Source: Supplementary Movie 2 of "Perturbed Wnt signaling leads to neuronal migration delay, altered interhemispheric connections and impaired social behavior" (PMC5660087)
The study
The authors alter canonical Wnt signalling in layer 2/3 callosal projection neurons of the rat somatosensory cortex during their glia-guided radial migration, and examine the migration and later circuits and behaviour.

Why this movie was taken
It compares living neurons in the cortical plate under three conditions, side by side and labelled: Control (left), dnTCF4 (middle) and dnTCF4 + C-Kit (right). dnTCF4 is a dominant-negative transcription factor that represses canonical Wnt target genes; C-Kit is a receptor tyrosine kinase. Plasmids were electroporated in utero at E18, with doxycycline from E21 to switch on the inducible transgenes. Electroporated cells carry a fluorescent reporter (GFP in the listed expression plasmids), shown in greyscale. Confocal time-lapse of 300 µm acute coronal slices at P1, one image per 10 min; printed clock 00:00 to 10:10 (h:min). Scale bar 20 µm. Green arrowhead: a tracked cell's starting point; red arrowhead: its current position. Cortical orientation is not labelled. The bar chart at far right is an added summary, not image data, and should be ignored.

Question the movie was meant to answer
How do electroporated neurons move in each of the three conditions?

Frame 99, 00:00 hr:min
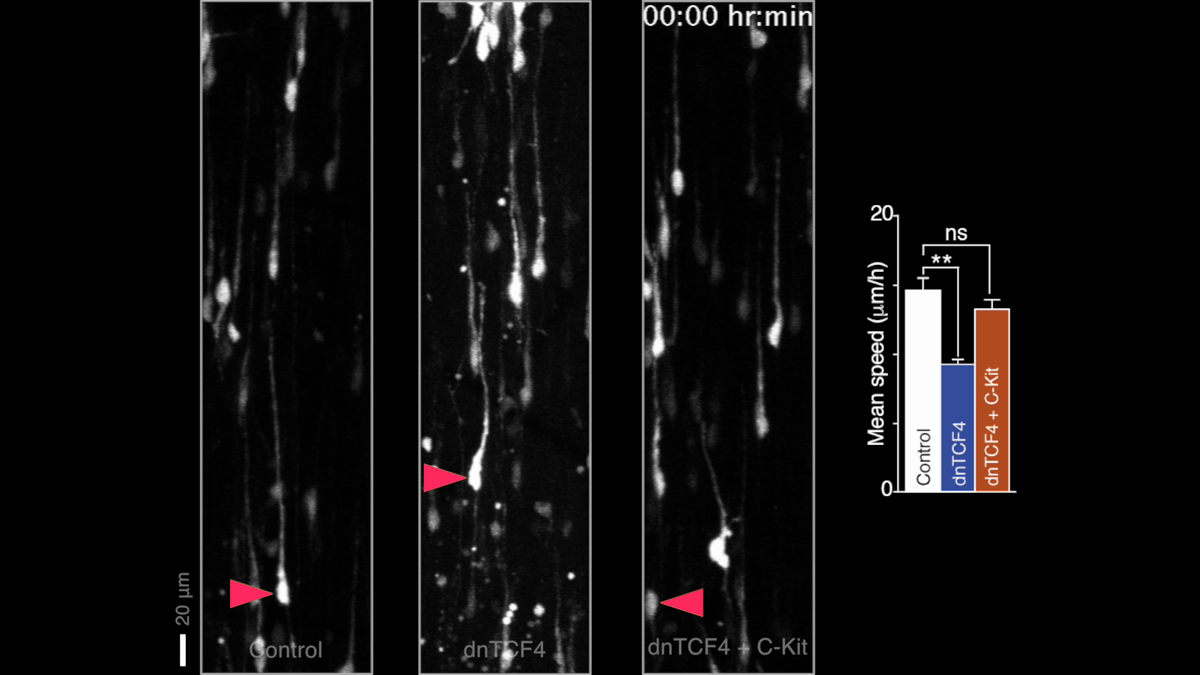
Layer 2/3 callosal neurons are in transit through the cortical plate of all three slices, most of them in the bipolar form typical of glia-guided migration. Each extends a leading process from a spindle-shaped soma, and these run nearly parallel, as expected for cells following radial glial fibres. The fibres themselves are unlabelled. Since leading processes normally point toward the pia, their shared direction probably marks the pial side.

In other work on radial migration, the leading process grips the glial fibre, the centrosome advances into a swelling ahead of the nucleus, and microtubule motors and actomyosin then bring the nucleus forward. Movement is therefore usually saltatory. Here dnTCF4 represses canonical Wnt target genes, so the experiment asks whether this transcription sustains locomotion and whether added C-Kit can compensate.

At this starting point, repression has not abolished polarity. The tracked control neuron has a slim leading process more than 100 µm long, and the tracked dnTCF4 neuron also has a long one, though thicker at its base and bent. The tracked dnTCF4 + C-Kit cell is dim and partly cropped; a brighter neighbour has an irregular soma with short side extensions, while others look conventionally bipolar. Speed cannot yet be judged.

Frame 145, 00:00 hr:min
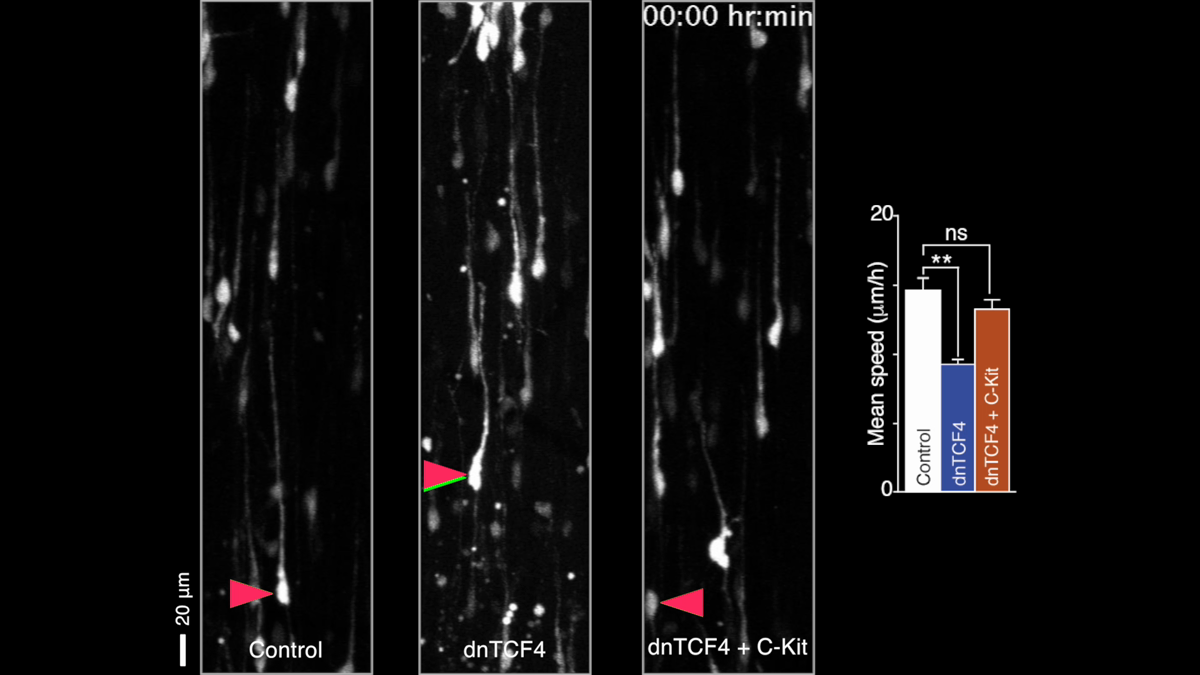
The neurons have not moved in any of the three slices: the clock still reads 00:00, and every soma and leading process is where it was, so this is the same biological moment held on screen. The slight separation of the two arrowheads beside the tracked dnTCF4 neuron is annotation only, because its soma and bent leading process are unchanged. It should not be read as a first step of nuclear movement, and the stillness of the neurons says nothing yet about pausing or about an effect of repressing Wnt target genes.

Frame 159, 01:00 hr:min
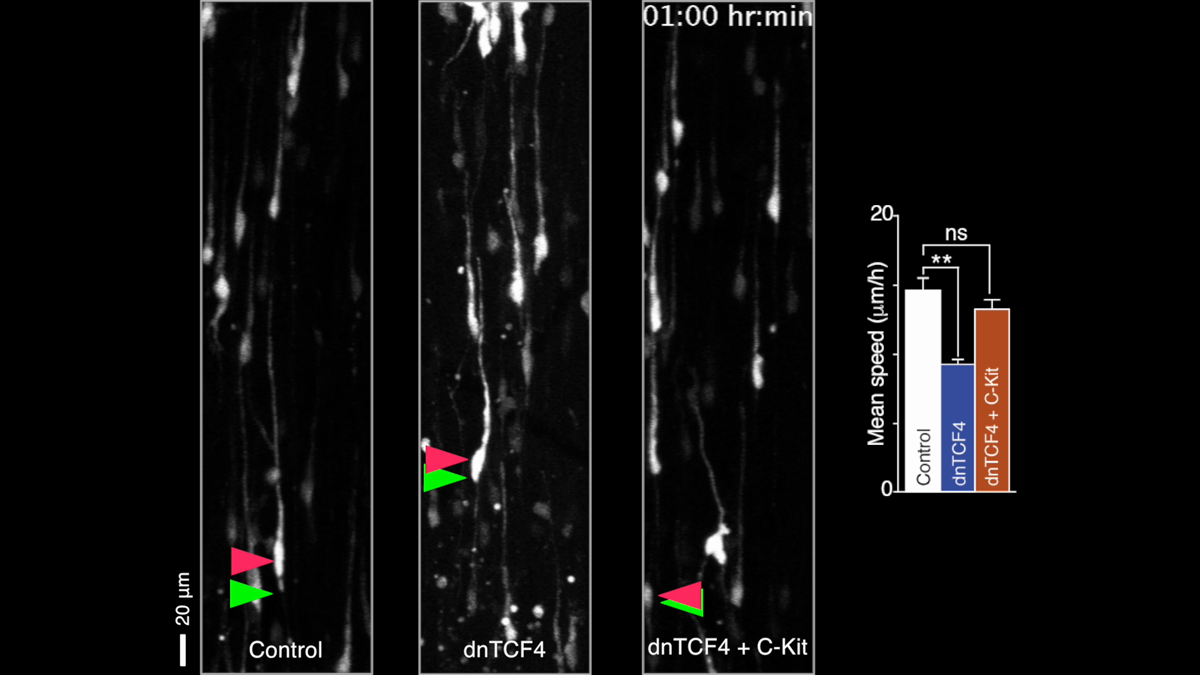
The neurons are now advancing along their leading processes, which supports the earlier guess that these point toward the pia. Stationary neighbours in each slice argue against tissue drift.

The tracked control soma creeps for most of the hour, then jumps in the last ten minutes, ending about 20 µm ahead and elongated. This is saltatory locomotion, probably a nucleus being drawn into the leading process by microtubule motors and actomyosin.

The tracked dnTCF4 soma advances only about 5 µm, its front tapering into the thick, bent process, whose tip appears to extend. Outgrowth thus seems to continue while the soma lags, hinting at a weak translocation step, or just a pause: a neighbour moves nearly 20 µm.

With C-Kit added, the tracked cell hardly moves and the irregular neuron reshapes its short extensions in place, yet several bipolar neighbours travel 30 µm or more, one about 80 µm. Cells vary too much for one hour to rank the conditions.

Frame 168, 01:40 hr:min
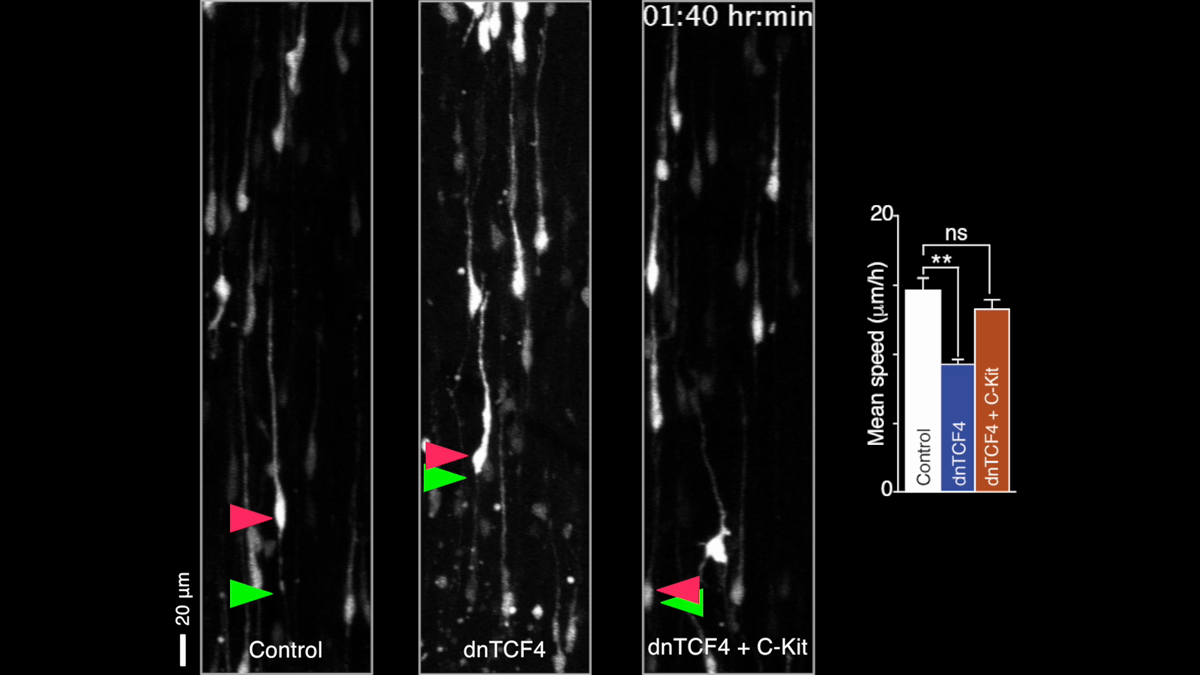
The control neuron keeps translocating, while the tracked dnTCF4 neuron nearly stalls. The control soma gains about 27 µm in 40 min, some 10 µm of it in the first ten, then advances in smaller steps of 5–8 µm. It changes from stretched to a more compact spindle, leaving a thin trailing process, as expected when the rear is drawn in after a nuclear jump.

The dnTCF4 soma gains only 2–3 µm, with its process still thick and bent. The process tip no longer reaches as far past the neighbouring soma, so the earlier apparent extension was not sustained; retraction is likely, though dimming or overlap could contribute. Polarity thus persists without effective soma advance, but a nearby dnTCF4 soma moves about 13 µm, so locomotion is not abolished.

With C-Kit added, the tracked cell stays essentially in place, gaining about 1 µm, and the irregular neuron still reshapes its extensions where it is, yet several bipolar neighbours move 25–30 µm. These neighbours hint at preserved motility, although the tracked cell does not yet show it.

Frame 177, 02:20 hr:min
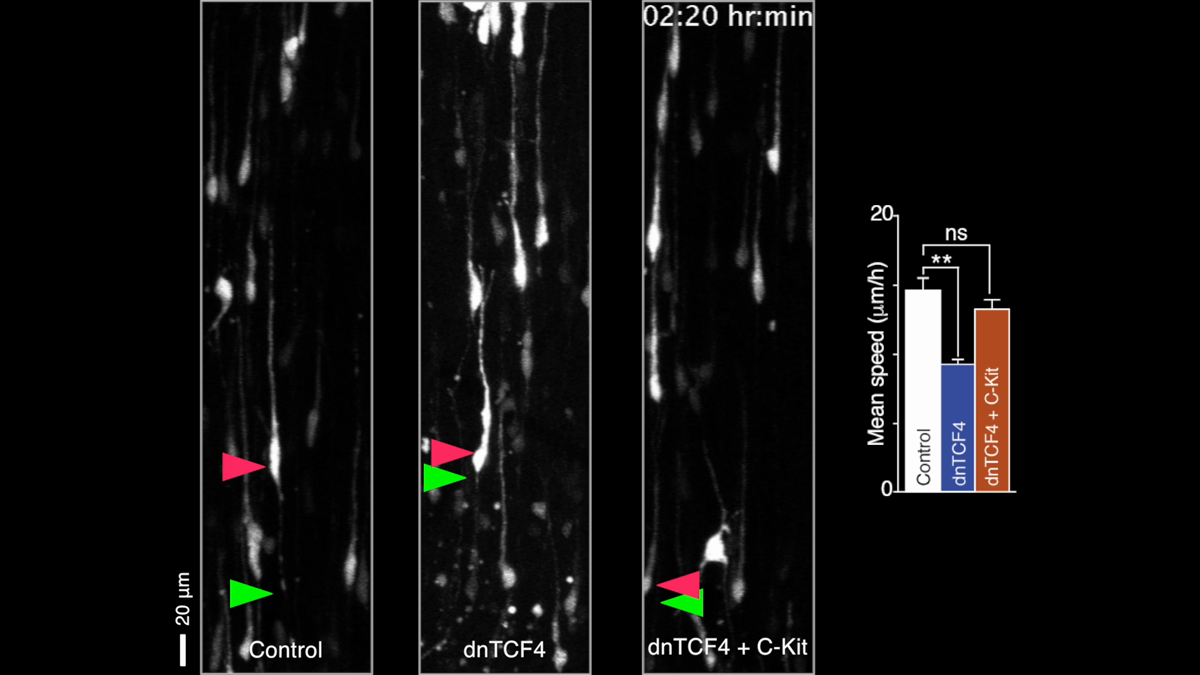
The control neuron keeps locomoting at an uneven but sustained pace, so its coupling of leading process to soma is working well. Its soma gains about 33 µm in 40 min: roughly 8, then 5, then 12 and 8 µm per ten-minute step. It stretches and tapers into the process during the fast phase, consistent with a nucleus being pulled forward. The process is also visible farther ahead, so its front probably advances with the soma.

The tracked dnTCF4 soma gains only 1–2 µm. Its process tip appears to reach past the neighbouring soma again, so the earlier retraction looks like part of repeated probing without productive nuclear movement. Bright dnTCF4 neighbours move only about 2–4 µm, although one dim cell moves about 17 µm; slowing is thus variable, not complete arrest.

With C-Kit added, several bipolar neurons advance 17–25 µm, strengthening the case for preserved motility. The tracked cell holds for 20 min, then creeps about 7 µm as it stretches into its leading process, which probably marks the start of a nuclear advance. The irregular neuron stays put while its side extensions shorten.

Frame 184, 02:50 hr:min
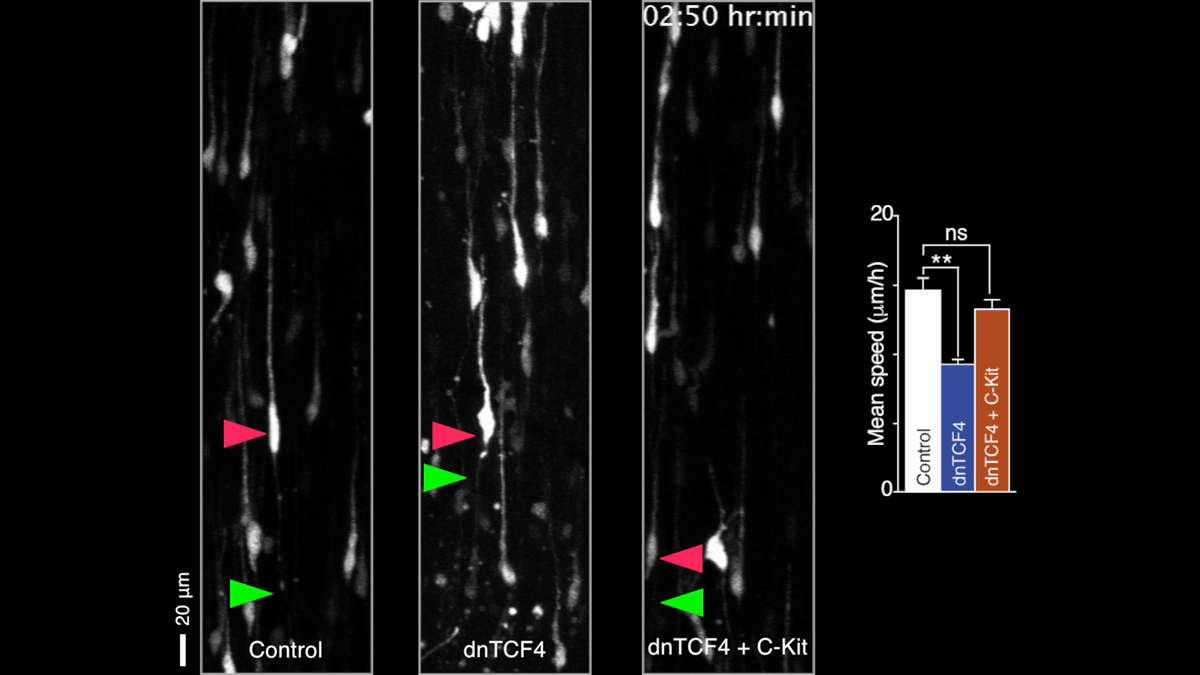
The tracked dnTCF4 neuron finally makes a full translocation step, so repressing Wnt target genes has not disabled its nuclear-movement machinery. Its soma barely moves for 20 min while the thick base of the leading process stays swollen. In the last ten minutes the soma advances about 20 µm, reappearing rounded where that base had been, with a small remnant behind it. This is probably the nucleus entering the pre-nuclear swelling as the rear detaches. I earlier suggested a weak step; long pauses between normal-sized jumps now fit this cell better. Its bright neighbours still gain only about 0–4 µm.

The control soma advances about 16 µm in steps of roughly 7, 2 and 7 µm, and its process tip also moves ahead, so extension and translocation stay matched.

With C-Kit added, the tracked cell now moves about 17 µm, ending its near-stall, and bipolar neighbours gain 19–31 µm. The irregular neuron remains in place, so motility still depends on the individual cell.

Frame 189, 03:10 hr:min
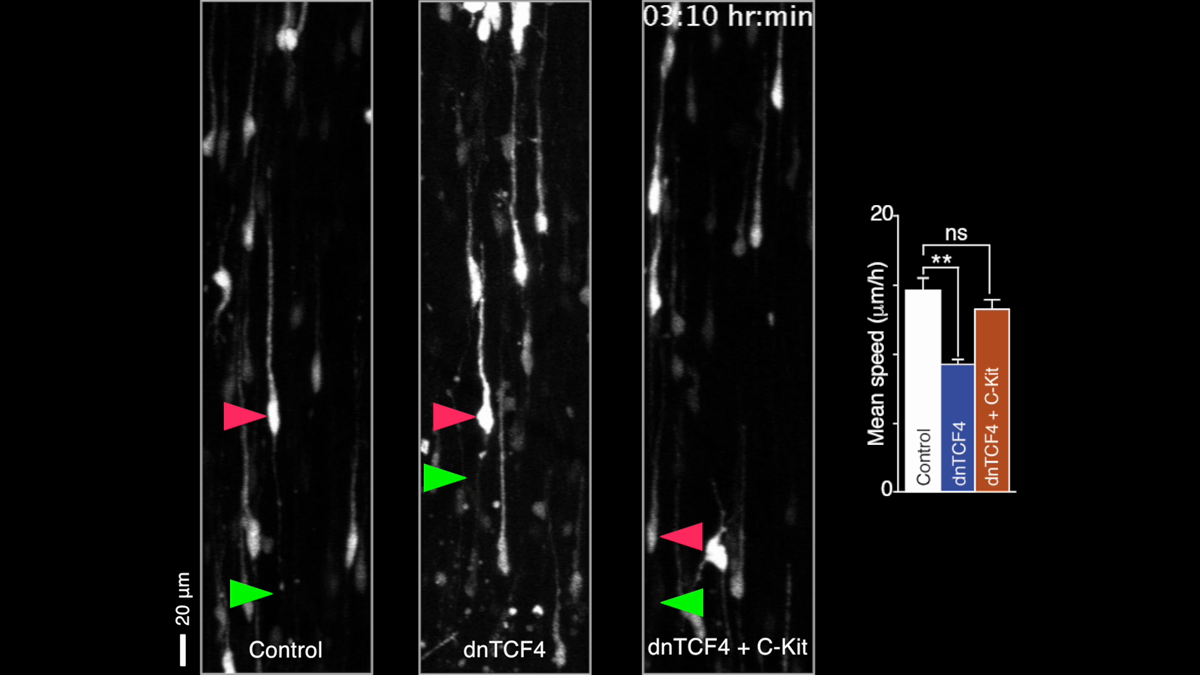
The tracked dnTCF4 neuron settles back into a pause after its jump, supporting long gaps between translocation steps rather than an inability to move the nucleus. Its soma gains about 4 µm in the first ten minutes, becoming a smooth teardrop, then hardly advances. The small remnant stays where it was left, now farther behind the cell. Its bright neighbours gain at most about 4 µm, although a soma farther back advances about 8 µm.

The control soma moves about 9 µm and shortens into a compact spindle, while its process becomes visible roughly 20 µm farther ahead. The process is probably extending ahead of another nuclear step. Control neighbours advance about 12–22 µm.

With C-Kit added, the tracked cell gains about 9 µm, slightly more in the first ten minutes than in the second, so it is slowing after its jump. One bipolar neighbour travels about 25 µm in two similar steps. The irregular neuron stays put, sprouting a rearward extension as a front one shortens: active protrusion without locomotion.

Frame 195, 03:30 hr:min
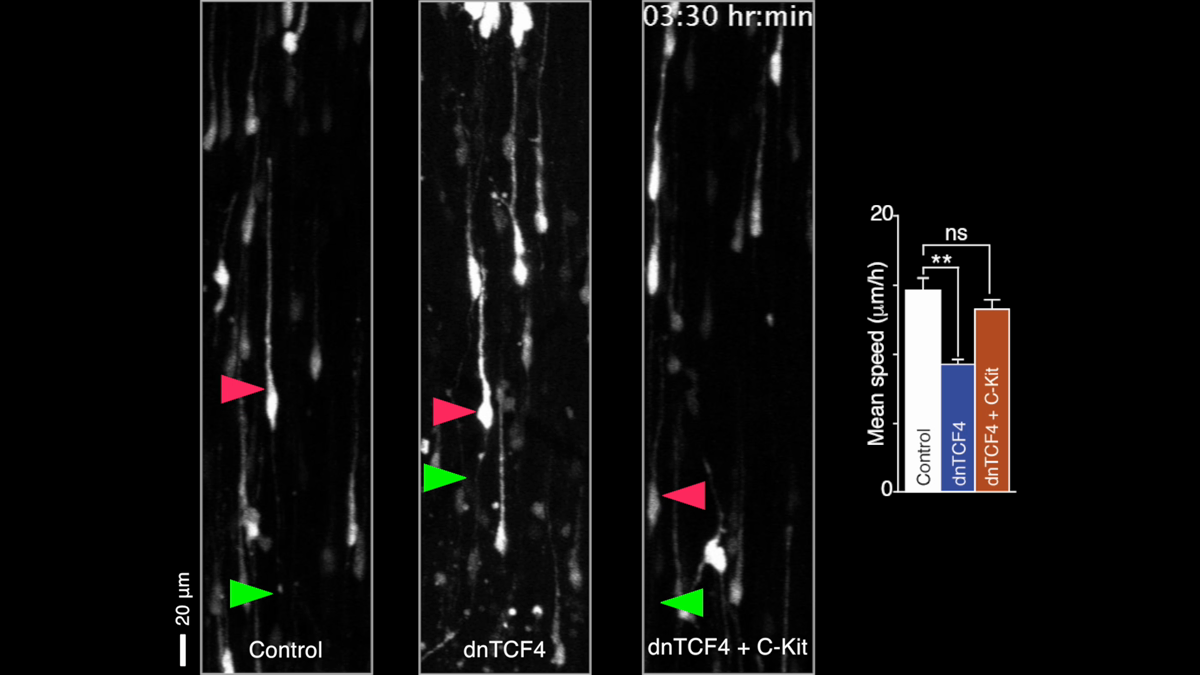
The tracked dnTCF4 neuron stays in its post-jump pause, while the tracked control and C-Kit neurons keep translocating. The paused soma gains only about 3 µm. One dnTCF4 soma behind it jumps about 10 µm in the first ten minutes, rounds from a long spindle to a teardrop, then nearly stops. This again suggests that the step itself works under repression but is followed by long rests. A bright, stationary dnTCF4 neighbour develops a clearer side branch on its leading process, perhaps because it is probing without advancing, although overlap with another cell is possible.

The control soma advances about 8 µm and tapers into its process, probably as the nucleus is drawn forward. Its process tip gains slightly less.

With C-Kit added, the tracked cell accelerates, covering about 18 µm. It elongates, then compacts farther ahead, as expected for traction followed by rear retraction. Bipolar neighbours move about 9–15 µm, while the irregular neuron remains in place.

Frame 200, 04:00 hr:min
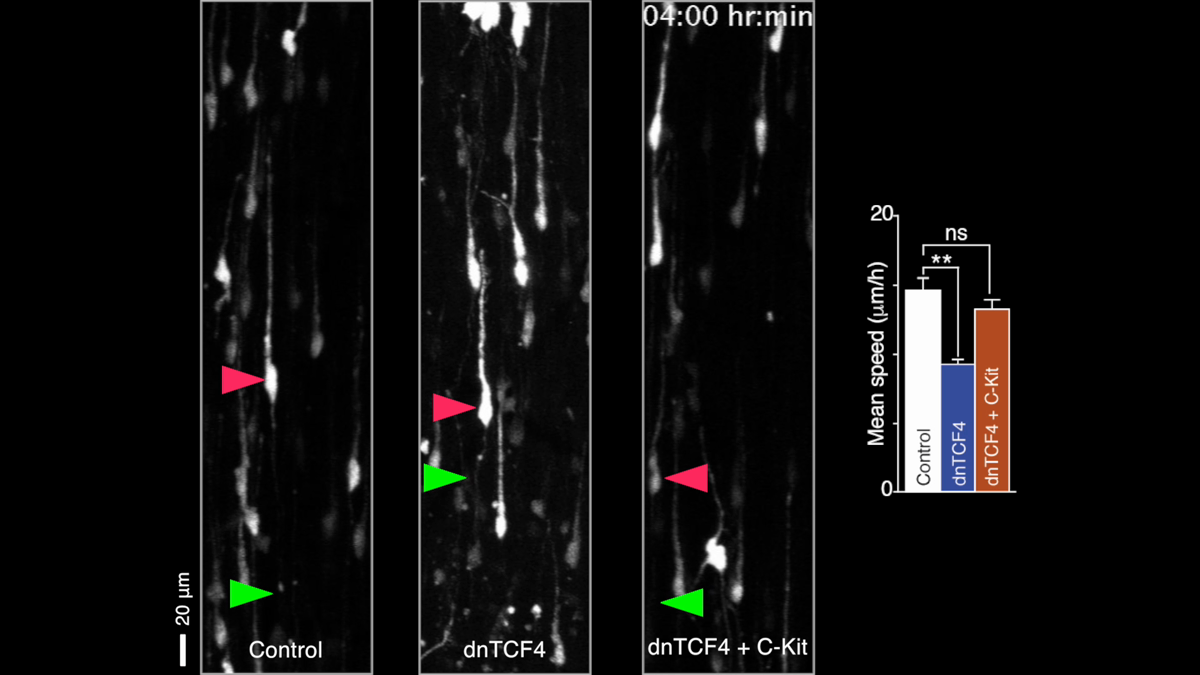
The repressed neurons keep probing without much advance, while control and C-Kit neurons turn polarity into soma movement. The tracked dnTCF4 soma gains only 2–3 µm, and its stout leading process persists, so it remains in its post-jump rest. Beside it, the stationary dnTCF4 neuron lengthens its side branch by several micrometres, mainly in the first ten minutes. This makes a real branch more likely than the overlap I considered earlier. A dnTCF4 soma farther back advances about 8 µm, so slowing still varies between cells.

The control soma moves about 14 µm, nearly all of it in the first ten minutes, then holds as its rear draws in: one nuclear step followed by a rest. A control neighbour covers about 30 µm.

With C-Kit added, the tracked soma advances about 17 µm in two similar steps, then slows sharply in the last ten minutes. One bipolar neighbour travels about 50 µm, fast for 20 min and then slower, while others gain 15–30 µm. The irregular neuron extends a front process but remains in place, so protrusion alone does not drive locomotion.

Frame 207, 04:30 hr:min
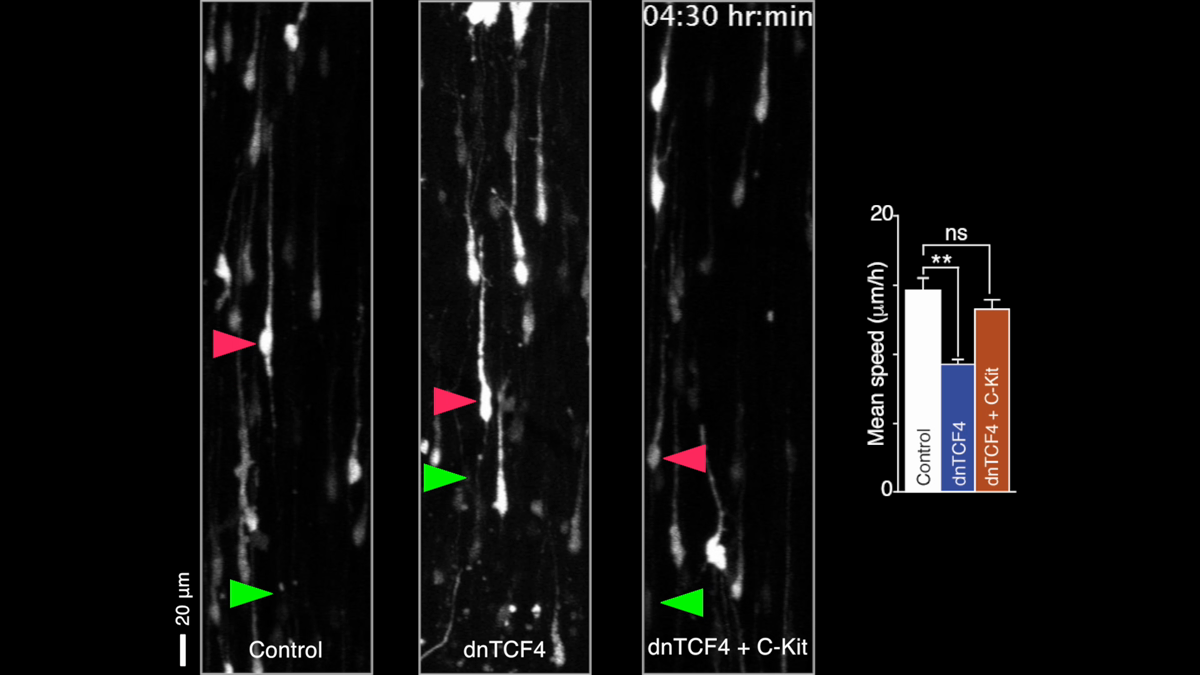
The control neuron completes a clear two-stroke cycle. Its soma advances only about 6–7 µm over the first 20 min while the process base just ahead swells, then jumps about 19 µm into that swelling, leaving a thin trailing process. This matches the expected sequence of forward cytoplasm and centrosome preparing the way for the nucleus, although neither organelle is labelled.

The tracked dnTCF4 soma gains only about 4 µm while its process tip extends roughly 8 µm, so protrusion again outpaces nuclear movement. The neuron behind it advances about 15 µm, mostly in the first ten minutes, so repressed cells can still step. The stationary neighbour's side branch shortens by several micrometres, which suggests exploratory, unstable branching rather than lasting growth.

With C-Kit added, the tracked soma advances about 13 µm, slowing in the last ten minutes, and bipolar neighbours cover about 13–37 µm. The irregular neuron still stays in place, so these cells remain heterogeneous.

